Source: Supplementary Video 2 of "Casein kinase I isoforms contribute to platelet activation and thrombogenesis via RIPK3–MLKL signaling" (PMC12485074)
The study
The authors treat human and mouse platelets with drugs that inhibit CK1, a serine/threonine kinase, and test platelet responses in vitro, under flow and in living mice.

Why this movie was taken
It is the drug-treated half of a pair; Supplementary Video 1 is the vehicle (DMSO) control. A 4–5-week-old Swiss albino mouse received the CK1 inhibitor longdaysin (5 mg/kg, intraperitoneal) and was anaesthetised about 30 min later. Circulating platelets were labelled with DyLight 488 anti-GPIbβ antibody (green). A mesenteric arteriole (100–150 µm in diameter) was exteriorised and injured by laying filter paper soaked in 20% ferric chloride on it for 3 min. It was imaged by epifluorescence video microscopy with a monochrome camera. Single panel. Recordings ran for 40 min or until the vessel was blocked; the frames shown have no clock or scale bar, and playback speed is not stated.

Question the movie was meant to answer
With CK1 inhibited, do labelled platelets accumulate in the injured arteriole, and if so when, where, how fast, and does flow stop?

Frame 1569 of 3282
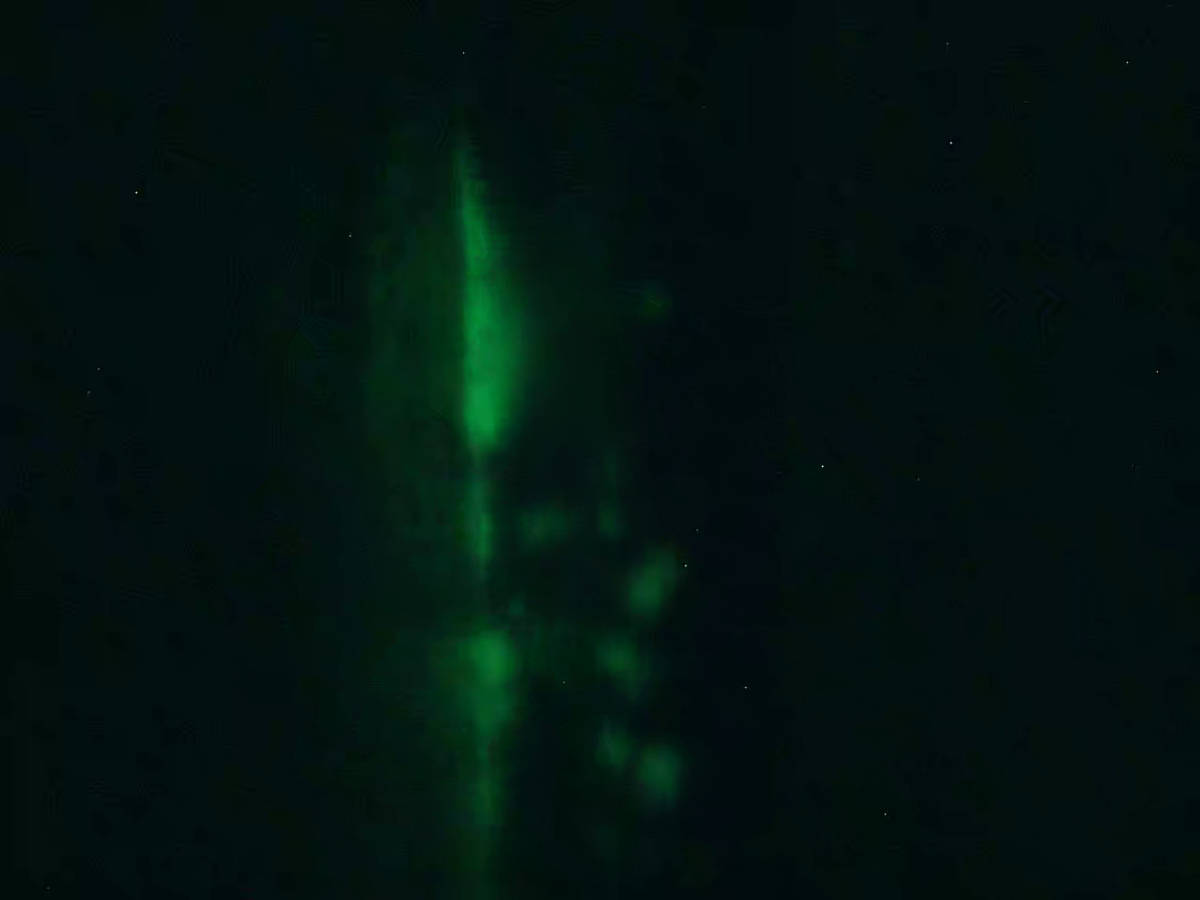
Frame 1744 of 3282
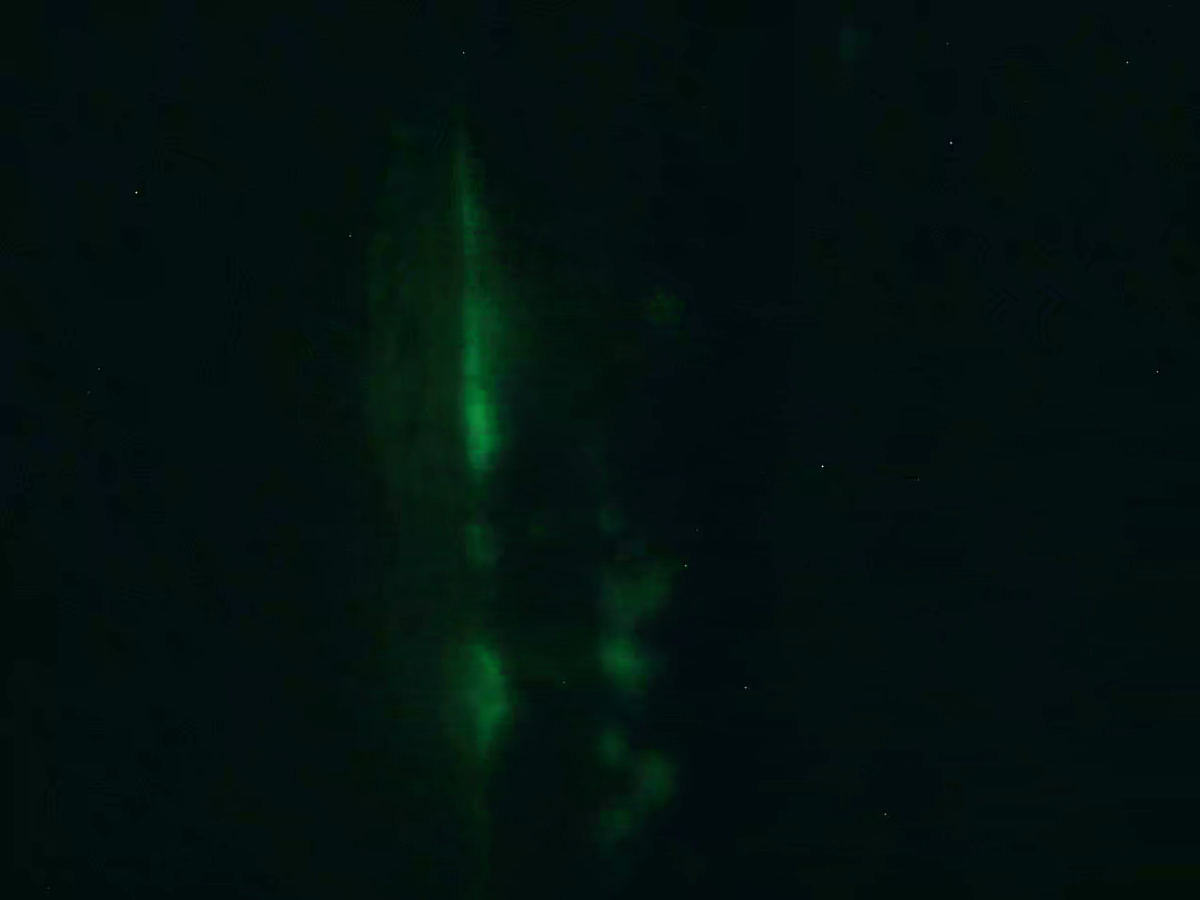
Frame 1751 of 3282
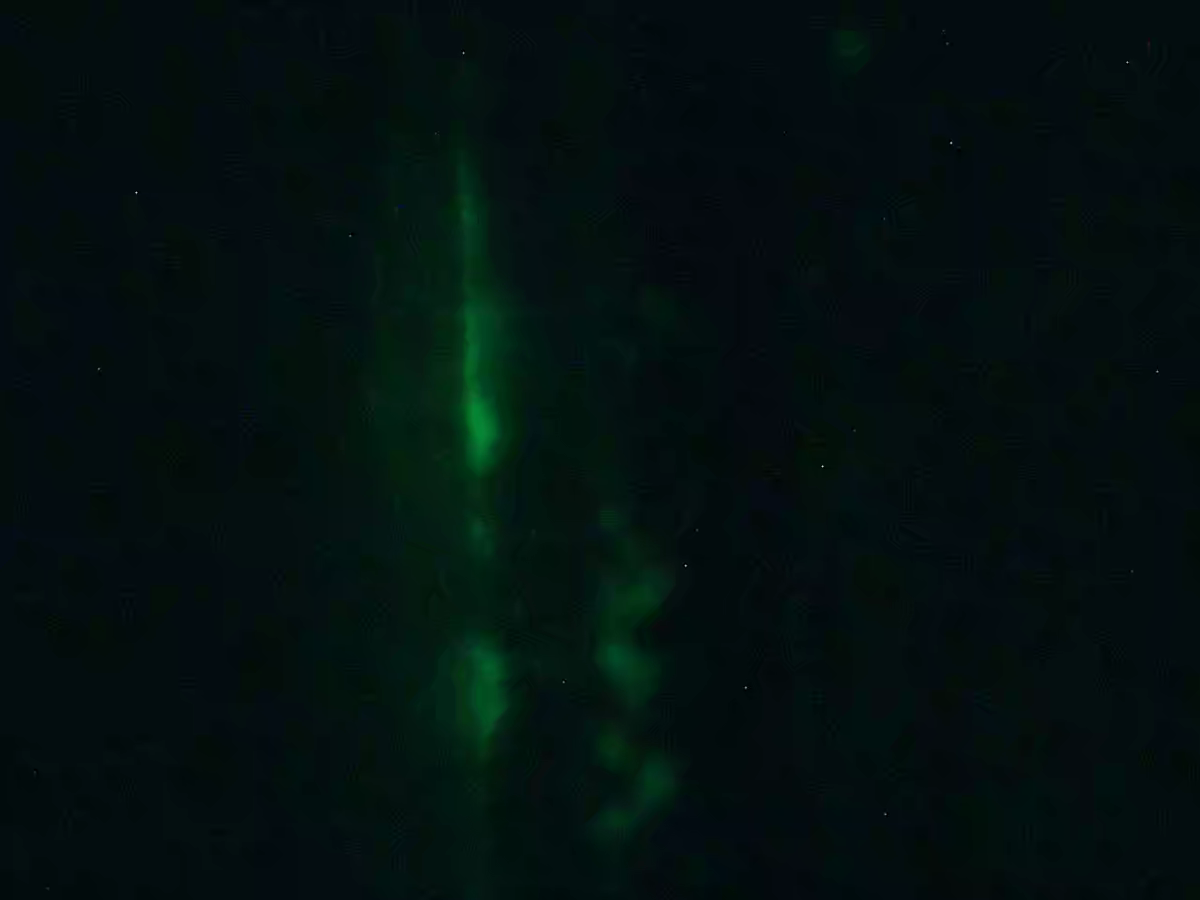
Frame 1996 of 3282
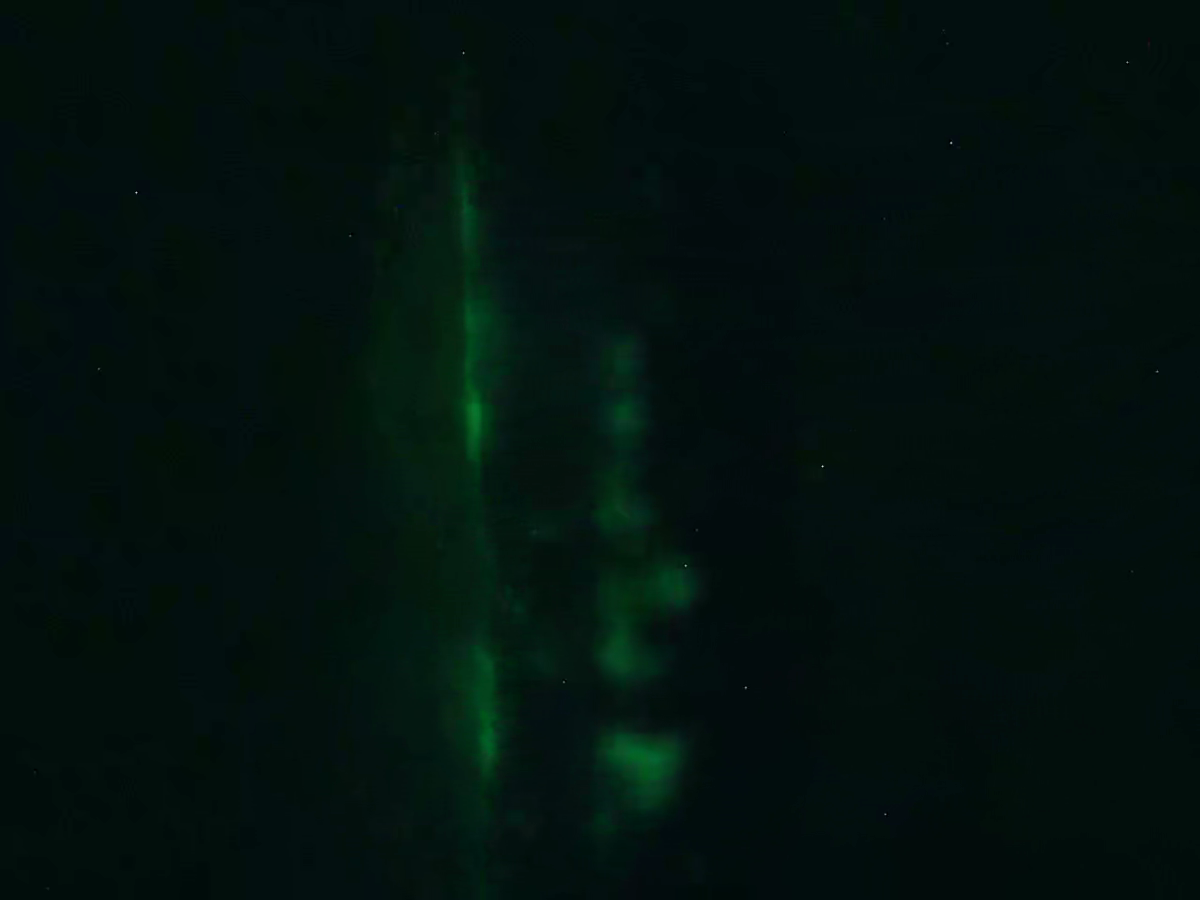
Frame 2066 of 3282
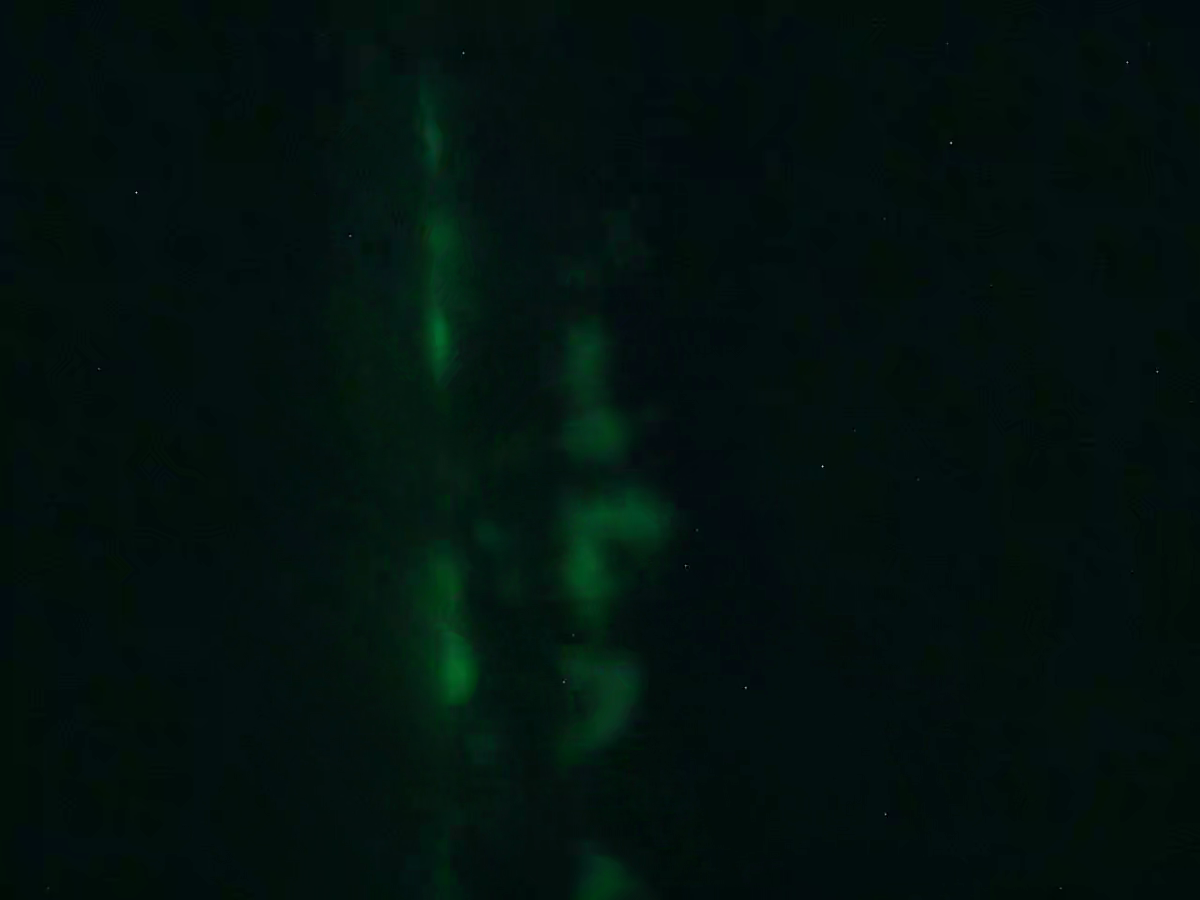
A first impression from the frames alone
Both rows grow toward the same side rather than toward each other. Seen: each row has a straight edge on the side away from the dark strip and bulges toward the strip side. The wall thrombus bulges into the gap, while the other row extends ridges into the strip and keeps a flat edge toward the gap. Two opposite walls of one lumen should grow toward each other. Inference: these may be same-side walls of two parallel vessels (arteriole and companion venule), or injury may be one-sided. If so, 'lumen spanning' should be judged within each vessel, and the persistent gap between the rows may not be the residual lumen of the arteriole.

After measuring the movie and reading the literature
The second clot row lies outside the arteriole
In this one drug-treated mouse movie two rows of platelets grow in the same direction instead of toward each other, probably because they line two neighbouring vessels (the injured arteriole and, most likely, the vein beside it), and the authors' own figure draws the arteriole around only one row.

Are the two platelet rows opposite walls of the injured arteriole? Probably not, but the decisive tests (plasma dye, depth, brightfield, flow velocity) cannot be run on this material.

The observation holds in 2 of 2 stretches of one movie. From frames 2077 to 2497 the right row's strip-side edge advanced in 123 of 148 pixel-rows and retreated in none, while its gap-side edge moved into the gap in only 6. From 2575 to 2845 the counts were 159 of 195, none, and none. The left row's gap-side edge advanced in 106 of 193 and 159 of 230, less uniformly, with some retreats. So both rows grow toward the dark strip. Edges were relative to each row's own peak, sideways drift was at most 1.5 px, and vertical offsets did not change the result. Before about frame 1750 the right row is scattered dots, so the reader's start is too early.

The anatomy offers an explanation. Before platelets stick, the field shows a thin line, dim gap, bright band and dark strip. The first right-row deposits appear on the strip's near edge. The vehicle control, 1 of 1, has the same layout mirrored, but not a second full row. In its strip, labelled bodies were detected 59 times, against 0, 0 and 1 in three equal-width tissue areas. The control strip therefore carries labelled cells. That the treated strip is the same kind of vessel, and a venule, is inferred.

The source figure supports this. Fig. 5A's lines enclose the left row and the gap and leave the right-hand deposits outside. The text and supplements searched mention only arterioles. The layout is visible in print but unexplained, and the row's later growth is not described.

Evidence against: green signal crosses the gap in many frames, 57 of 71 and 46 of 46 in the late stretches, though this mixes threads with glow, and some threads seem to reach the right row. The right row overlaps the bright band, and no moving bodies were resolved in the treated strip. A single vessel stays possible, at about one in five.

The use is modest. The space between the rows is not simply the arteriole's residual lumen, and the brighter platelet row late in the movie lies outside the authors' outline, so whole-field fluorescence would overstate arteriolar thrombus here. Nothing shows that the paper's diameters or occlusion times were mismeasured. One treated and one control movie cannot show a drug effect on veins. Ferric chloride on paper injuring a neighbouring vessel is ordinary, so interest is moderate to low.

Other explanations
1. One lumen between the rows, which are its opposite walls (about 0.10). For: gap-crossing signal and threads. Against: the right row's gap-side edge moved into the gap in only 6 of 148 and 0 of 195 pixel-rows while its strip side advanced; the authors' outline stops short of it; the control strip carries labelled bodies.
2. One wide vessel from x~480 to ~815 with a dark red-cell core (about 0.06). For: the bright band could be a cell-poor layer. Against: the band lies on one side only in both movies; the authors outline only the outer third; the row at the band/strip border would have no wall to hold it.
3. One vessel with the right row on its floor or roof (about 0.04). Not excluded without depth information; does not explain the band or the outline.
4. Drift, brightening or blur: rejected for frames 2077-2845.
5. Growth direction set by flow rather than wall side: not testable, flow direction not resolved.

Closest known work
Nearest: PMC12485074 (source, opened): same field, arteriole outlined round one row. Left as new: measurement that both rows grow the same way, and that the later, brighter row is outside that outline.
PMC9629830 (same laboratory, passages opened): same mesenteric arteriole method with 10% ferric chloride; passages do not mention a companion venule.
PMC10644720 (passages opened): mesenteric artery, ferric chloride on filter paper; no neighbouring vein described in the passages.
PMC5344406 (passages opened): mesenteric artery, 10% ferric chloride; artery only in the passages.
PMC13675921 (review, passages opened): no statement on companion-vessel deposits found.
PMC4561902 (abstract only): ADP-induced thrombi in mouse cerebral arterioles and venules; different trigger and organ.
That ferric chloride on paper can injure both vessels of a pair is general expectation; I found no open paper stating it for this layout.

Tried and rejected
- Fixed-threshold edges: glow filled the gap and edges hit the split line; replaced by half-of-peak edges.
- Transient map to find flow lanes: in the treated movie transients sit on the thrombi and flow was not resolved in gap or strip. Moving bodies were found in the control strip, so the failure in the treated movie is not evidence of no flow, given its dim, compressed strip.
- Strip edges after about frame 850: too faint and affected by glow.
- Dating the right row's growth direction from frame 1311: early edges too variable.
- Gap-bridge count: does not separate threads from glow, so reported as evidence against, not as proof.

